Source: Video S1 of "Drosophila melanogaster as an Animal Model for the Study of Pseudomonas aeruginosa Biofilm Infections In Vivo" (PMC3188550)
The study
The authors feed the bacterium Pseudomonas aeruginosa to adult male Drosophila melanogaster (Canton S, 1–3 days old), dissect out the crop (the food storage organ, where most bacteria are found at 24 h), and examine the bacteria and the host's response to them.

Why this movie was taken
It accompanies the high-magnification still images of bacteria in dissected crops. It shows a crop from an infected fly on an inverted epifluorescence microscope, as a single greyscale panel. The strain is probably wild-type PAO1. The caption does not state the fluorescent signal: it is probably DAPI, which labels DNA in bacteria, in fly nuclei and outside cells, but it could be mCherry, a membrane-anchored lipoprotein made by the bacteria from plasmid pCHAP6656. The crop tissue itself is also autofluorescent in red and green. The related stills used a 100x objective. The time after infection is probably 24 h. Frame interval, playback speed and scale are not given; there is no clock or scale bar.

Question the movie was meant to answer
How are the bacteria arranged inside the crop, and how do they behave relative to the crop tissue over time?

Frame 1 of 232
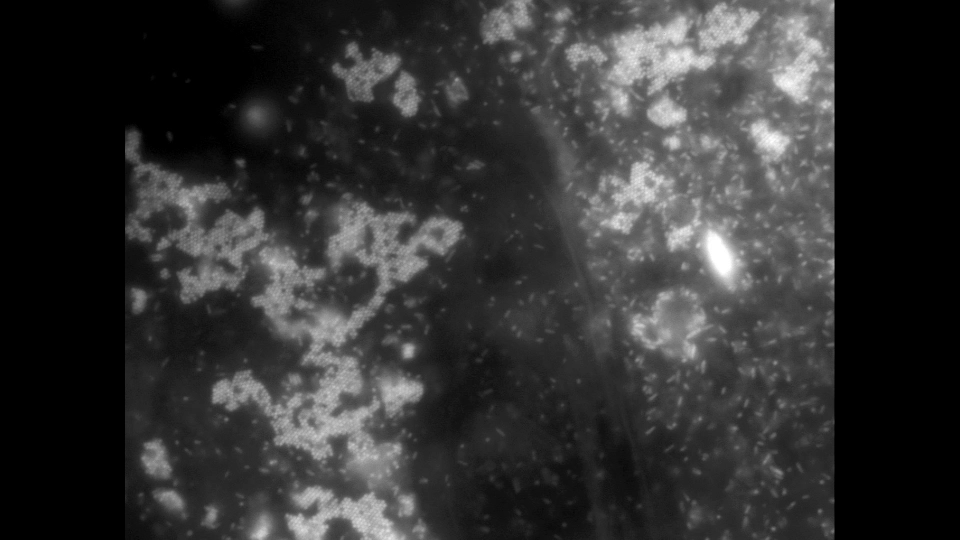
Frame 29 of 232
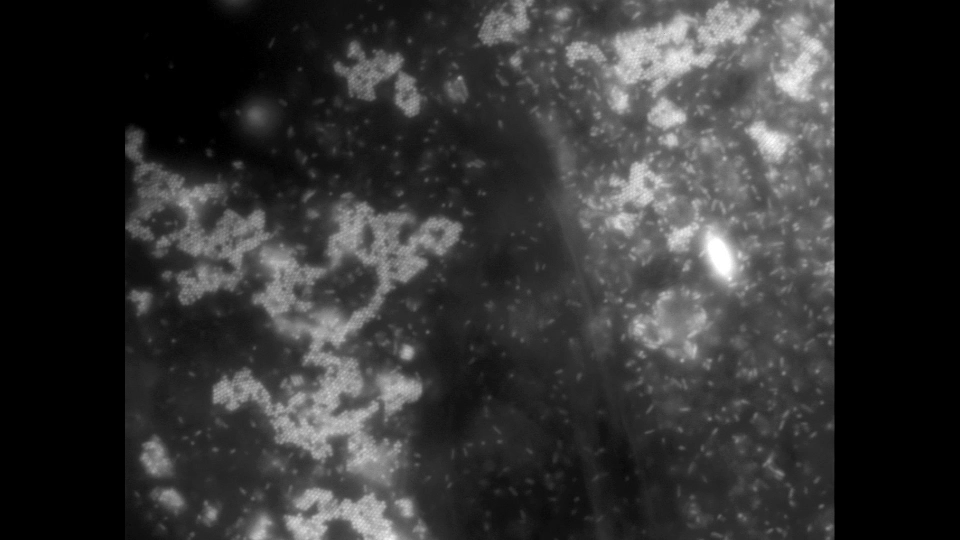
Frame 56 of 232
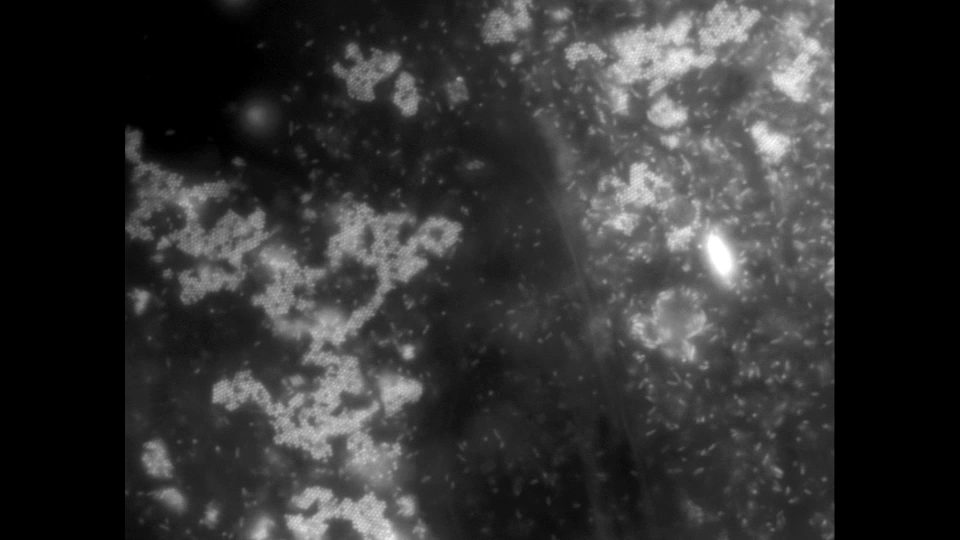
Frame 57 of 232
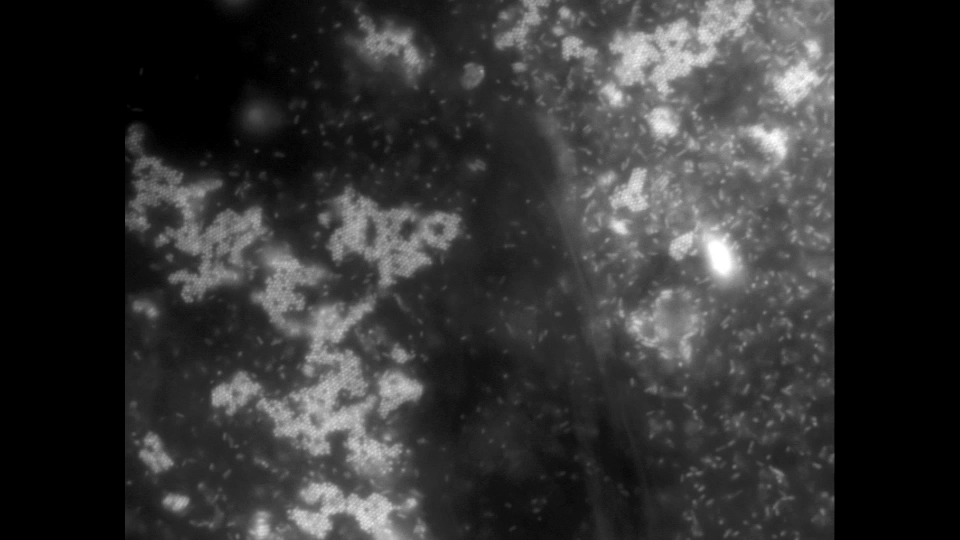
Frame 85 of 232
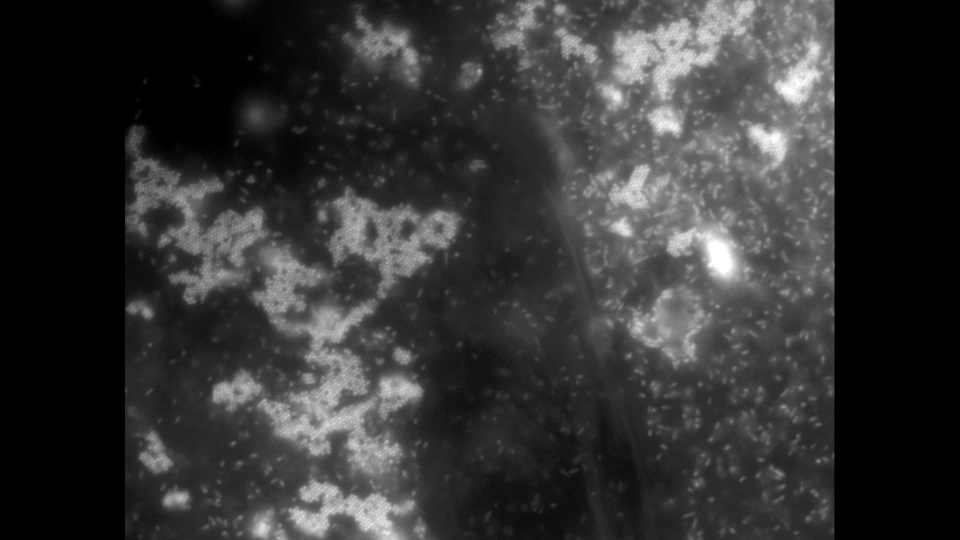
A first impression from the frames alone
The packed dots may be upright rods forming an ordered palisade, or a second, rounder microbe. The patches are near-hexagonal sheets of dots about as wide as the single rods, often with sharp straight edges, and some form small square-looking blocks. Upright P. aeruginosa, possibly attached by one pole, is the notes' reading. Rods splaying from edges support it, yet the interior dots almost never appear as tilted or side-on rods. If the signal is DAPI it would label any microbe, so a commensal or a coccoid contaminant from food could form the sheets while P. aeruginosa supplies the mobile rods. If they are upright PAO1, such a crystalline single-layer palisade in an insect crop would be unusual beside the mushroom-like or disordered biofilms usually described in vitro. Species identity is not shown.

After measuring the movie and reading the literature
Dots in fly-crop sheets are upright rod bacteria
The honeycomb sheets of dots in the infected fly's food pouch are most likely rod-shaped bacteria packed side by side and seen end-on, because several pieces that tip over show parallel rods; the source paper already reports this arrangement, so a second, round microbe is not needed.

Not tested here: species, optical side view and cause. No marker resolves single dots, there is no z-stack, and the movie covers one field of one crop, with 33 distinct exposures.

The first reader asked whether the packed dots are upright rods or a second, rounder microbe. The dots are real and ordered: 776 of 1,950 patch windows were dominated by six-fold order, spacing 4.11 px; simulated disordered packing passed in none, and a square lattice would have read as four-fold. The other 60% of windows did not pass, through holes, edges or blur (inference).

Rods rather than spheres is supported by pieces that tip over. Of nine pieces followed, four show parallel stripes clearly by eye, and the tumbling raft sometimes shows only two to four rods side by side. A stripe score flags these four in 14-22 of 33 exposures each, against 6 of 459 windows in large sheets. It also flags a blurred piece with no visible stripes in 16 of 33, so it partly reads outline, and it is zero in three pieces that stay as dots. Simulated tilted sheets of spheres scored in 10 of 120 cases, upright rods in 62 of 120; edge-on, spheres shrink to a thin line and rods keep a thick band. The lattice spacing equals free-rod width, and one lattice cell carries 1.1 times the light of a sharp free rod, or 1.4 times that of all free cells. Automatic stripe lengths and a first order measure failed. For large sheets that never tip, rods are inferred by likeness.

That the rods are PAO1 is inferred from mCherry aggregates and the loss of large microcolonies in a pel mutant. A rod-shaped commensal is not excluded.

The source paper already reports two orientations, side-to-side and pole-to-pole, and floating microcolonies, citing this movie; Fig. 3B is the same patch. PMC8406328 later called them multilayers of stacks and showed PAO1 stacking in polymer-rich medium. A depletion cause is plausible but untested; wild-type PAO1 aggregates disperse in PBS in vitro.

One detail may be wrong in print. The paper infers 7-15 cells per hexagon from 6-8 um, but by its own bar one dot spacing is about 6 um and single rods about 9-15 um long. Bars ten times too large would make each dot one cell, 0.6 um apart (inference). Overall: real, ordinary, already in print.

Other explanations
1) A round second microbe (about 4%). For: interior dots look round, and most large sheets never tip. Against: side-on rods, spacing equal to rod width, and tilted-sphere simulation (10/120 stripe-like). Spheres stacked in a thick block were not simulated. 2) A rod-shaped commensal (about 8%): shape cannot exclude it; Fig. 1 aggregates and pel dependence argue against but do not resolve dots. 3) Pole-attached palisade on the crop wall as the general case (about 5%): small pieces drift and tip and the authors say the microcolonies float; for the large static left sheets attachment is not excluded by this movie. Rods appear radial around one dark sphere, n=1. 4) Compression or lattice artefact (below 1%): free regions lack the order. 5) Multilayers: brightness ratio 1.1-1.4 argues against several full layers in flat areas, but background, focus and display scale are uncontrolled, and bright blurred areas may be thicker.

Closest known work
Nearest: PMC3188550 (source, opened), same sheets and both orientations; differs in counting 7-15 cells per hexagon. PMC8406328 (mBio 2021, passages opened): PAO1 forms stacked side-by-side aggregates in eDNA/mucin medium and calls the source paper's Drosophila honeycombs 'multilayers of stacks'; same interpretation, no lattice or tilt measurement in the passages read. PMC9243289 (2022, passages opened): depletion aggregation in vitro, kept together by overexpressed Pel or Psl; no fly crop. PMC10272609 opened, no matching passage. Rhizobium and S. epidermidis honeycombs are cited by the source, not opened. Left as new: only the one-dot-one-cell count and the scale-bar doubt.

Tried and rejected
Point-based psi6: no better than the noise null, replaced by windowed Fourier analysis with controls. Automatic stripe pitch and length: unstable, not used. Stripe score on 9 pieces: useful but outline-sensitive; flags 16/33 exposures in a blurred piece without visible stripes, and 0/33 in three pieces. Square tetrads rejected. Single-layer sheet of spheres disfavoured. Compression as source of the lattice rejected. My earlier statement that the square block turns from stripes to dots is weakened: 6/8 exposures score stripe-like before the jump and 0/25 after, but identity across the jump is not proven and later the piece leaves the window.

